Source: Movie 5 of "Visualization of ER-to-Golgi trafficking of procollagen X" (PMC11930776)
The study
The authors tag the short-chain collagen procollagen X with cysteine-free GFP, film its transport from the endoplasmic reticulum (ER) to the Golgi in live cultured cells, and test which proteins its secretion needs.

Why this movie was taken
It is part of the description of the structures that carry procollagen X. Live human HT-1080 sarcoma cells transiently express GFP-COL10A1 (green, procollagen X) and mScarlet-RAB1B (red, a marker of the ER-Golgi intermediate compartment, ERGIC); overlap appears yellow. Ascorbic acid was added to induce procollagen transport, and the Golgi region was then photo-bleached. Single merged panel, a magnified region, confocal microscope, one frame every 1.5 s; the printed clock runs from 0.0 to 10.5 s, with zero set when the structure being followed was identified. Scale bar 2 µm. The caption mentions arrows, but none are visible in the first and last frames. The file was matched by its caption and number; a companion movie uses the same markers, so the match is not fully certain.

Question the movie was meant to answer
What shape are the structures that contain GFP-COL10A1, do they also contain RAB1B, and do they move, and if so where?

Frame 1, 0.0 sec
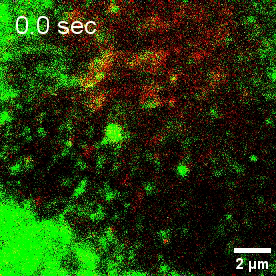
This human sarcoma cell is moving procollagen X from the ER, where three chains fold into a triple helix, toward the Golgi for secretion. Ascorbic acid supports this step because prolyl hydroxylases need it to stabilise the helix. From other work, cargo leaves at COPII-coated exit sites, and RAB1B acts on ERGIC membranes to recruit tethers and help build COPI coats. A type X helix is well over 100 nm long, awkward for a standard 60–90 nm COPII vesicle, so the shape of its carrier matters. Bleaching the Golgi region dims resident GFP-COL10A1, so cargo entering afterwards stands out.

Now procollagen X fills a dense, near-saturated compartment, probably unbleached ER, while the dimmer cytoplasm beside it holds scattered cargo-containing structures. One is a rounded body about 1 µm across with a short tail; its partial RAB1B overlap suggests an ERGIC element, though strong GFP could hide more. A smaller round body shows little RAB1B, and a rod about 1 µm long near the dense compartment also looks RAB1B-poor; it could be a tubular carrier or a piece of ER. RAB1B concentrates in a patchy cluster, partly overlapping procollagen, probably the ERGIC–Golgi zone. One frame cannot show which structures travel, or where.

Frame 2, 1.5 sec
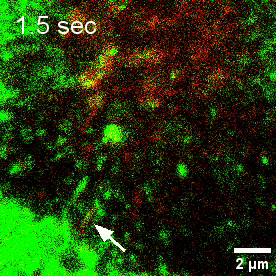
A slender RAB1B-positive element carrying procollagen X, the one the authors' arrow marks, is now at the edge of the dense, probably ER, compartment. It is about 1.5 µm long and thin, with RAB1B along its whole length and procollagen X clearest over the half farther from the dense compartment, where a neighbouring procollagen strand may add to it. That fits a tubular ERGIC membrane better than a small round vesicle. I cannot find it there 1.5 s earlier. It may have slid in along a microtubule, grown out of a nearby exit site, or tilted into focus; a mixed spot a little over 1 µm away could be its earlier position, but one interval cannot link them.

The RAB1B-rich zone meanwhile bears a second thin RAB1B tubule, also about 1.5 µm long and absent 1.5 s ago, pointing toward the dense compartment and holding no procollagen X above its surroundings. In other cells RAB1B tubules also leave the Golgi for the periphery (PMC4976911), so it may be returning membrane without this cargo, or it may have tilted into focus.

The neighbouring RAB1B-poor rod looks longer and thinner, with a faint trail back toward the dense compartment, which fits a stretching tubule or an ER strand. The two rounded bodies barely moved, so they are probably tethered or stationary.

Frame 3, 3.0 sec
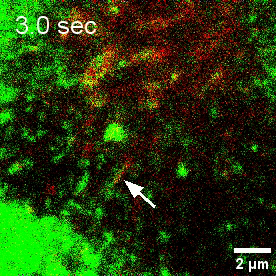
The RAB1B-positive carrier now makes a fast, directed run away from the dense, probably ER, compartment and generally toward the RAB1B-rich ERGIC–Golgi zone. If the arrowed element is the same one, as its matching size and markers suggest, it covered about 3 µm in 1.5 s, roughly 2 µm/s. That is too fast and straight for diffusion of something this large, and its long axis lies along its path, as expected of a tubule pulled along a microtubule. In other cells dynein drives such ER-to-Golgi runs and kinesin-1 opposes it (PMC4021352); no motor or microtubule is labelled here.

RAB1B marks the whole tubule and is about equally strong at its two ends, while procollagen X fills the rear two-thirds and drops to background at the front. This could be a real cargo-poor membrane domain, though a delay between channels would also offset the markers at this speed.

The cargo-free RAB1B tubule that reached out from the ERGIC–Golgi zone now has a gap at its base, with a RAB1B streak beyond it, as if a piece had pinched off; one end leaving focus would look similar.

The RAB1B-poor rod crept only about 0.2 µm and lost its faint trail, weakening my stretching-tubule reading. The two larger rounded bodies barely moved, but a small RAB1B-poor procollagen spot well away from the carrier probably shifted about 0.9 µm, so movement is not confined to RAB1B-positive carriers.

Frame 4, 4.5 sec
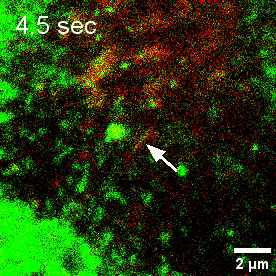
The RAB1B-positive carrier keeps running the same way, which makes motor-driven transport along a track more convincing than a single jump did. If it is the same element, it moved about 2 µm further in 1.5 s, roughly 1.4 µm/s: slower than my estimate for the previous step, but almost on the same line. It still looks thin and about 1.5 µm long, so the membrane is travelling as a whole rather than growing from a fixed base. Its axis now tilts slightly away from its path, perhaps because the track bends or the tubule flexes.

RAB1B again runs the length of the tubule, slightly stronger toward both ends, while mixed signal in the middle and, more weakly, the rear shows that some procollagen X is still aboard, though faint and near the noise; the front again has none above background. Some of the procollagen behind the carrier 1.5 s ago may belong to a separate structure, since a fading patch remains near that position.

The carrier passes the large rounded body without visibly fusing. Its front is now about 1.5 µm short of the nearest RAB1B-rich ERGIC–Golgi patches; arrival is not yet shown.

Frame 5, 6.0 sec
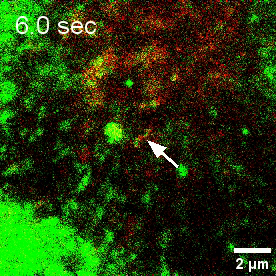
The RAB1B-positive carrier has stalled: its centre shifted only about 0.2 µm in 1.5 s, after runs of roughly 3 and 2 µm. It remains more than 1 µm short of the nearest RAB1B-rich ERGIC-Golgi patch, so this is a pause on the way rather than arrival. Such stop-and-go movement is common for motor-driven cargo. The motors may have let go, opposing kinesin and dynein may be balanced, or the membrane may be held at an obstacle or tether; nothing here separates these.

The carrier is still a thin, slightly bent tubule a little over 1 µm long. Procollagen X now appears toward both ends, most clearly at the rear, with RAB1B strongest between them. With the membrane at rest, procollagen X also reaches toward the front, so the cargo-poor front seen during the runs looks less like a fixed domain and more like noise or channel delay during movement.

Two small, RAB1B-poor procollagen spots have probably each moved about 1 µm, if correctly matched: one lies between the RAB1B-rich patches and the other well away from them. The two larger rounded bodies barely moved, so the small spots are the mobile ones among the RAB1B-poor structures.

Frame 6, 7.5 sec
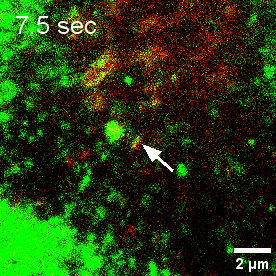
The RAB1B-positive carrier is still stalled and has, if anything, slipped back: its centre lies about 0.4 µm toward where it came from, a small shift beside the earlier runs of 2 to 3 µm. Most of this comes from its front, which withdrew about 0.6 µm while the rear stayed nearly in place, so the tubule is now a steeper, more compact body about 0.8 µm long. Loss of pulling force at the front would let a stretched membrane relax like this; a brief kinesin-driven reversal, or one end tilting out of focus, could look the same.

Procollagen X and RAB1B now overlap more clearly, supporting a shared membrane whose markers were blurred or offset during movement. The carrier remains separate from the large rounded body and about 2 µm short of the nearest RAB1B-rich patch, so delivery is not shown.

Elsewhere, a few RAB1B spots show little procollagen X, perhaps ERGIC elements without much cargo.

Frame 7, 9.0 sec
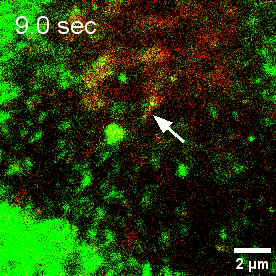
The RAB1B-positive carrier has come out of its stall and made another run, reaching the edge of a RAB1B-rich patch that was already there, probably part of the ERGIC-Golgi zone. If it is the same element, its centre moved about 2 µm in 1.5 s, about 1.3 µm/s and close to the speed of the last run; its previous position is now empty, which supports the match. The stall was therefore a reversible pause, as when motors detach and re-engage or a tether lets go, and the small backward slip did not become a return to the ER.

The carrier is again drawn out into a thin tubule, about 1 µm long, so its compact shape during the pause may have been relaxed membrane that is now pulled straight. Its front overlaps a mixed spot at the corner of the patch. That spot has been there since the start, so it is at least partly the patch's own membrane, but within 1.5 s its procollagen X rose by about half and its RAB1B by about 40%. RAB1B is now brighter there than at any earlier time, while procollagen X is only slightly above its earlier highest level. The carrier's tip lying over the patch would explain this, and so would delivery; contact is plausible, but fusion is not shown. The large rounded body again stayed nearly in place.

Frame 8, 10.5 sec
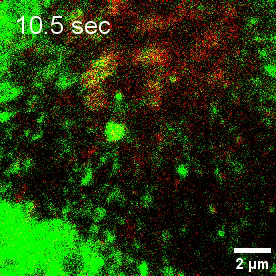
The RAB1B-positive carrier no longer exists as a separate tubule: the thin tail outside the ERGIC-Golgi patch is gone, and the mixed spot at its front has faded in both markers. Merging could end this way after about 7 µm of stop-and-go travel, if procollagen X spread into a larger membrane. However, cargo kept in the patch should leave it brighter than before the carrier came, and instead its procollagen X has dropped to the lowest level of the movie and its RAB1B has also fallen back. Spread beyond the patch, departure from the focal plane and onward movement therefore all remain open, and fusion is possible but not supported by any lasting gain of cargo.

A small round procollagen X spot with little visible RAB1B probably moved about 1 µm, leaving its old position empty and heading out from between the patches toward the large rounded body, which stayed nearly in place. At about 0.7 µm/s this may be motor-driven too, perhaps a post-Golgi carrier, though one step cannot show that. Movement is therefore probably not restricted to RAB1B-rich tubules, nor always toward the Golgi zone.

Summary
Procollagen X folds in the ER, leaves at exit sites and passes through ERGIC membranes to the Golgi; RAB1B marks the intermediate stage. In this cell, GFP-COL10A1 filled a dense compartment, probably ER, and also occupied scattered bodies, while RAB1B was concentrated in a distant patchy zone, probably ERGIC–Golgi. A thin tubule about 1.5 µm long, carrying both markers, appeared beside the dense compartment at 1.5 s. If it is one object throughout, it ran about 3 µm by 3.0 s and 2 µm by 4.5 s, stalled at 6.0 s, and slipped back and shortened at 7.5 s. It ran again to the edge of a RAB1B-rich patch by 9.0 s and was no longer separate at 10.5 s. Runs of 1.3–2 µm/s point to motor-driven transport, probably by dynein on microtubules, as in other ER-to-Golgi carriers (PMC4021352), though neither was labelled. The two larger rounded bodies barely moved.

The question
The movie answers this partly. Structures containing GFP-COL10A1 include thin tubules, a rod, round bodies up to about 1 µm and smaller spots. The followed tubule contains RAB1B (1.5–9.0 s, overlap clearest at 7.5 s), unlike procollagen IV carriers in the same cell line, which were reported to lack RAB1 before reaching the Golgi (PMC10511052). The large round body also carries RAB1B, about five times or more the signal of the equally bright dense compartment, so it is not GFP spill-over; the second body, the rod and the smaller spots show little. The tubule moves from beside the probable ER toward the RAB1B-rich zone (1.5–4.5 and 9.0 s), with a pause at 6.0–7.5 s. Its identity between frames is inferred, because it jumps more than its own length in 1.5 s. Contact at 9.0 s is plausible. Fusion is not shown: the patch held less procollagen X at 10.5 s than before the carrier came, and no Golgi marker is present.

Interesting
1. A cargo-free RAB1B tubule about 1.5 µm long reached from the ERGIC–Golgi zone toward the ER at 1.5 s, and by 3.0 s a streak lay detached beyond a gap. It could be retrograde membrane; RAB1B tubules leave the Golgi in other cells (PMC4976911). Fairly sure it appeared, unsure of its direction. Test: faster volumes with KDEL receptor and COPI markers.

2. Small RAB1B-poor procollagen spots also move. One between the patches shifted about 1 µm from 4.5 to 6.0 s, paused, then moved toward the large body by 10.5 s; another, farther out, moved to and fro from the start, including a reversal between 6.0 and 7.5 s. They could be post-Golgi carriers or endolysosomes. Moderately sure of movement, unsure of identity. Test: RAB6 and LAMP1, plus nocodazole.

3. The large round body keeps its place and brightness, although its GFP is near saturation. Similar bodies in the companion movie with an ER marker (Movie 1) show little PDI, so it is probably not plain ER. It could be an ERGIC store or a degradative compartment: misfolded procollagen enters autophagy in other cells (PMC6331724), and RAB1 also acts in autophagosome formation (PMC4834429). Sure it is stationary, unsure why. Test: LC3, LAMP1 and SEC31 labelling, and bafilomycin.

4. The RAB1B-poor rod crept about 0.7 µm over 10.5 s along its own axis while its length fluctuated; the large body stayed put, so cell drift is unlikely. It could be a moving ER strand or a slow carrier. Low confidence. Test: a luminal ER marker, and photobleaching to check continuity with the ER.

